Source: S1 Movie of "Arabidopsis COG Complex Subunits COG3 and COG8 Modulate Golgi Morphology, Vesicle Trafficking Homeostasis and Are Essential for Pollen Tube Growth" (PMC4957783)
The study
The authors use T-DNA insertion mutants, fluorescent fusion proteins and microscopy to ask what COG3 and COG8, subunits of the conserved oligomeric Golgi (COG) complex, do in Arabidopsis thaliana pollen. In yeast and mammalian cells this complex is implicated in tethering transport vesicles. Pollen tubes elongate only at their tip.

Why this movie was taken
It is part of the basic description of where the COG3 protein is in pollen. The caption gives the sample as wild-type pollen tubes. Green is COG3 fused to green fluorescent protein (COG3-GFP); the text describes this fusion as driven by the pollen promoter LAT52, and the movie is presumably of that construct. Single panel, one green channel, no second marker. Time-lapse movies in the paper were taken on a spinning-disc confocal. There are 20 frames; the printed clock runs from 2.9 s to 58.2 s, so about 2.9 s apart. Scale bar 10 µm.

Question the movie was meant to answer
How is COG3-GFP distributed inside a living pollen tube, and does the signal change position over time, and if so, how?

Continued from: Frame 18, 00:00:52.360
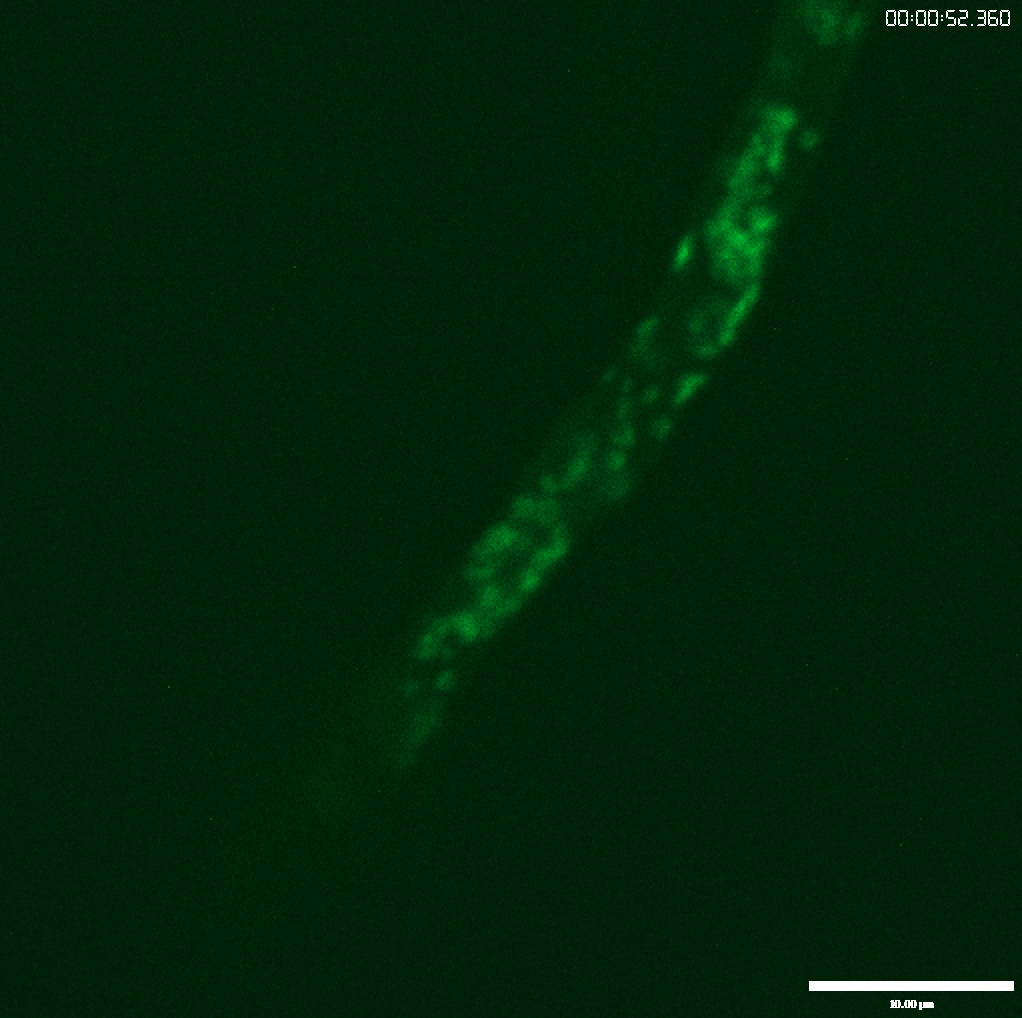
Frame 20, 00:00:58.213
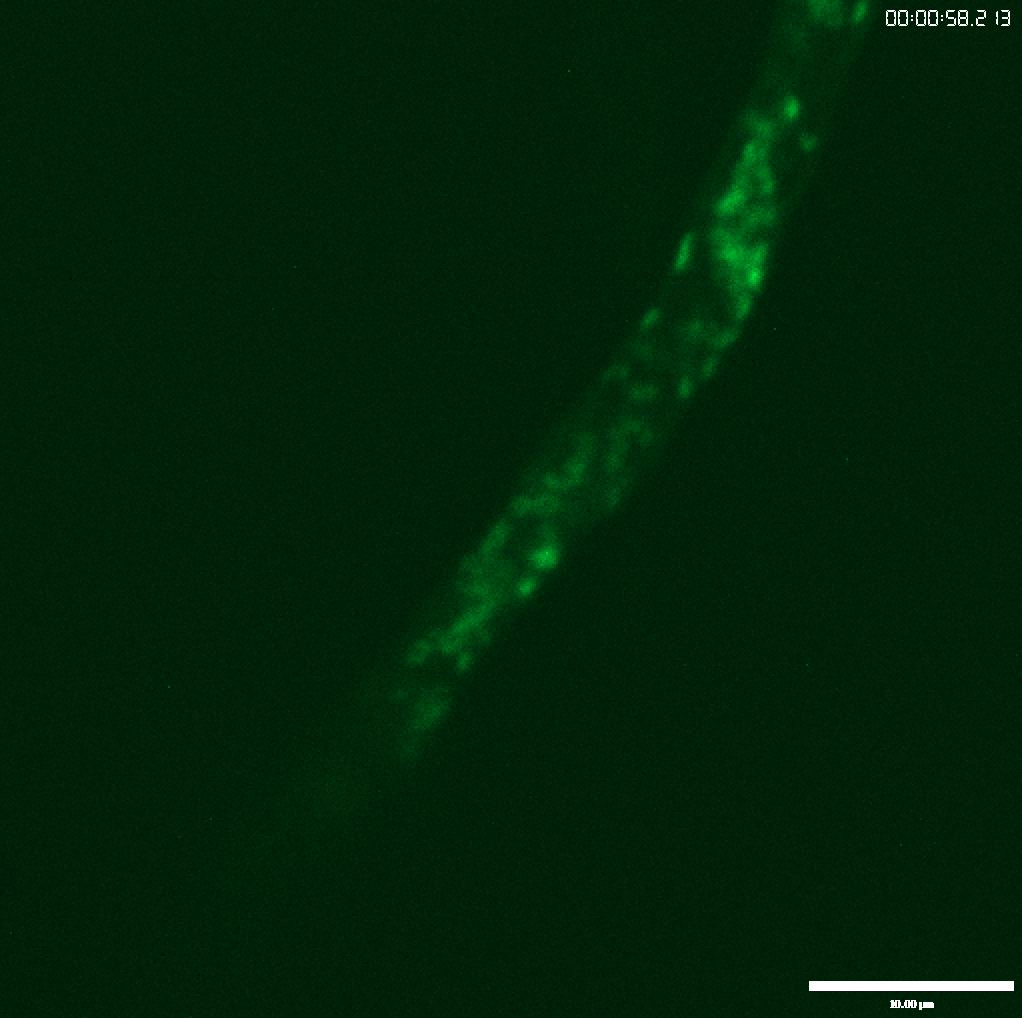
The tube keeps reshuffling its COG3 bodies without releasing visible COG3 into the cytosol; the haze between bodies does not rise. On one flank of the shank, a continuous bar about 3 µm long breaks into a line of smaller bodies, mostly in the last 3 s. This strongly supports reading such bars as rows of unresolved Golgi-like stacks. A bar on the opposite flank barely moves, so it is probably paused or tethered.

At the front, bodies and haze fill most of the crowd's darker centre, which favours a passing arrangement, but a smaller gap stays open just behind it, so a hidden organelle is not excluded. One faint body beyond the crowd returns about 1 µm, mostly within 3 s (roughly 0.3 µm/s), and rejoins it. The faint streak farther tipward persists, strengthens and shifts back by about 1 µm, making a COG3-bearing organelle there more likely than a brief focus change.

Across the minute, COG3 remains on discrete, moving organelles, as expected of a Golgi-associated protein. In this slice its signal thins by about a third in the front crowd and rises by about a third in the cluster at the tube's bend. Overall dimming of about 14% cannot explain opposite changes, but focus might. The movie cannot establish Golgi identity, vesicle tethering or tip growth, and actin-myosin transport remains an inference.

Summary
A pollen tube grows at its tip, supplied by Golgi stacks in the shank. In yeast and mammals, COG tethers vesicles that return enzymes within the Golgi. Here COG3-GFP stays on discrete bodies, many about 1 µm across, with weak haze between them that does not rise (2.9–58.2 s). The tube keeps rearranging these bodies inside a stationary outline. By 11.6 s neighbours already move both tipward and back, at unequal speeds. Traceable bodies cover roughly 0.2–0.5 µm/s, with pauses. From 32.1 to 37.9 s, far-shank bodies mostly advance while front-half bodies mostly return; the advance slows by 43.7 s, and by 52.4 s both halves show counterflow. Groups are temporary: the arc seen at 20.4 s loosens by 37.9 s, and a shank bar breaks into smaller bodies by 58.2 s. Faint bodies beyond the front crowd return to it. Transport by myosin along actin is the likely cause: Golgi movement in Arabidopsis pollen tubes is strongly reduced without two pollen myosins (PMC10346980). Neither actin nor myosin was labelled or perturbed here.

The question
COG3-GFP sits on many separate bodies spread along the shank and crowded toward the presumed tip end, with faint signal beyond. The signal does change position: bodies move both ways, pause, cluster and separate, while the scattered pattern persists. The movie answers this clearly for the shank; 2.9 s shows the distribution, and 11.6, 20.4, 32.1, 43.7 and 58.2 s show the movement. It answers only partly for the whole tube. Beyond the crowd the haze widens and fades over about 10 µm without an apex, so the tube is probably leaving focus there. Sampling every 2.9 s blurs identities and could miss fast runs; Golgi bodies in Nicotiana benthamiana share a range of mean speeds of 0.6–1.5 µm/s with other organelles (PMC4591342). The movie cannot show that the bodies are Golgi, or that COG3 tethers vesicles. Other work supports Golgi identity: in Arabidopsis, loss of the syntaxins SYP31 and SYP32 disperses COG from the Golgi into the cytoplasm (PMC8154076).

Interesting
1. The front crowd loses about 36% of its COG3 signal over the minute, while the cluster at the tube's bend gains about 36% and the whole tube dims by only about 14%. Organelles may gather at the bend, perhaps slowed by an unlabelled obstacle, or the crowd may sink from focus. Confidence is low with one tube and one slice. Test with volume imaging of straight and bent tubes with vacuole and nuclear markers.

2. A small body at the far-shank edge runs tipward about 2 µm in the first 9 s, then stays within about 1.3 µm from 20.4 to 58.2 s while neighbours travel. It may have been captured by the cortex or ER, or have entered slow cytoplasm. Confidence is moderate, since another body could replace it between frames. Test with faster imaging alongside an ER marker, photoconverting single bodies.

3. The front of the crowd wanders over about 3 µm, and bodies beyond it come back. The tube may turn organelles back there, perhaps at an actin boundary. Confidence is low, because the same place is where focus is lost. Test with volume imaging of COG3, an actin marker and the tube outline, with and without low-dose latrunculin B.

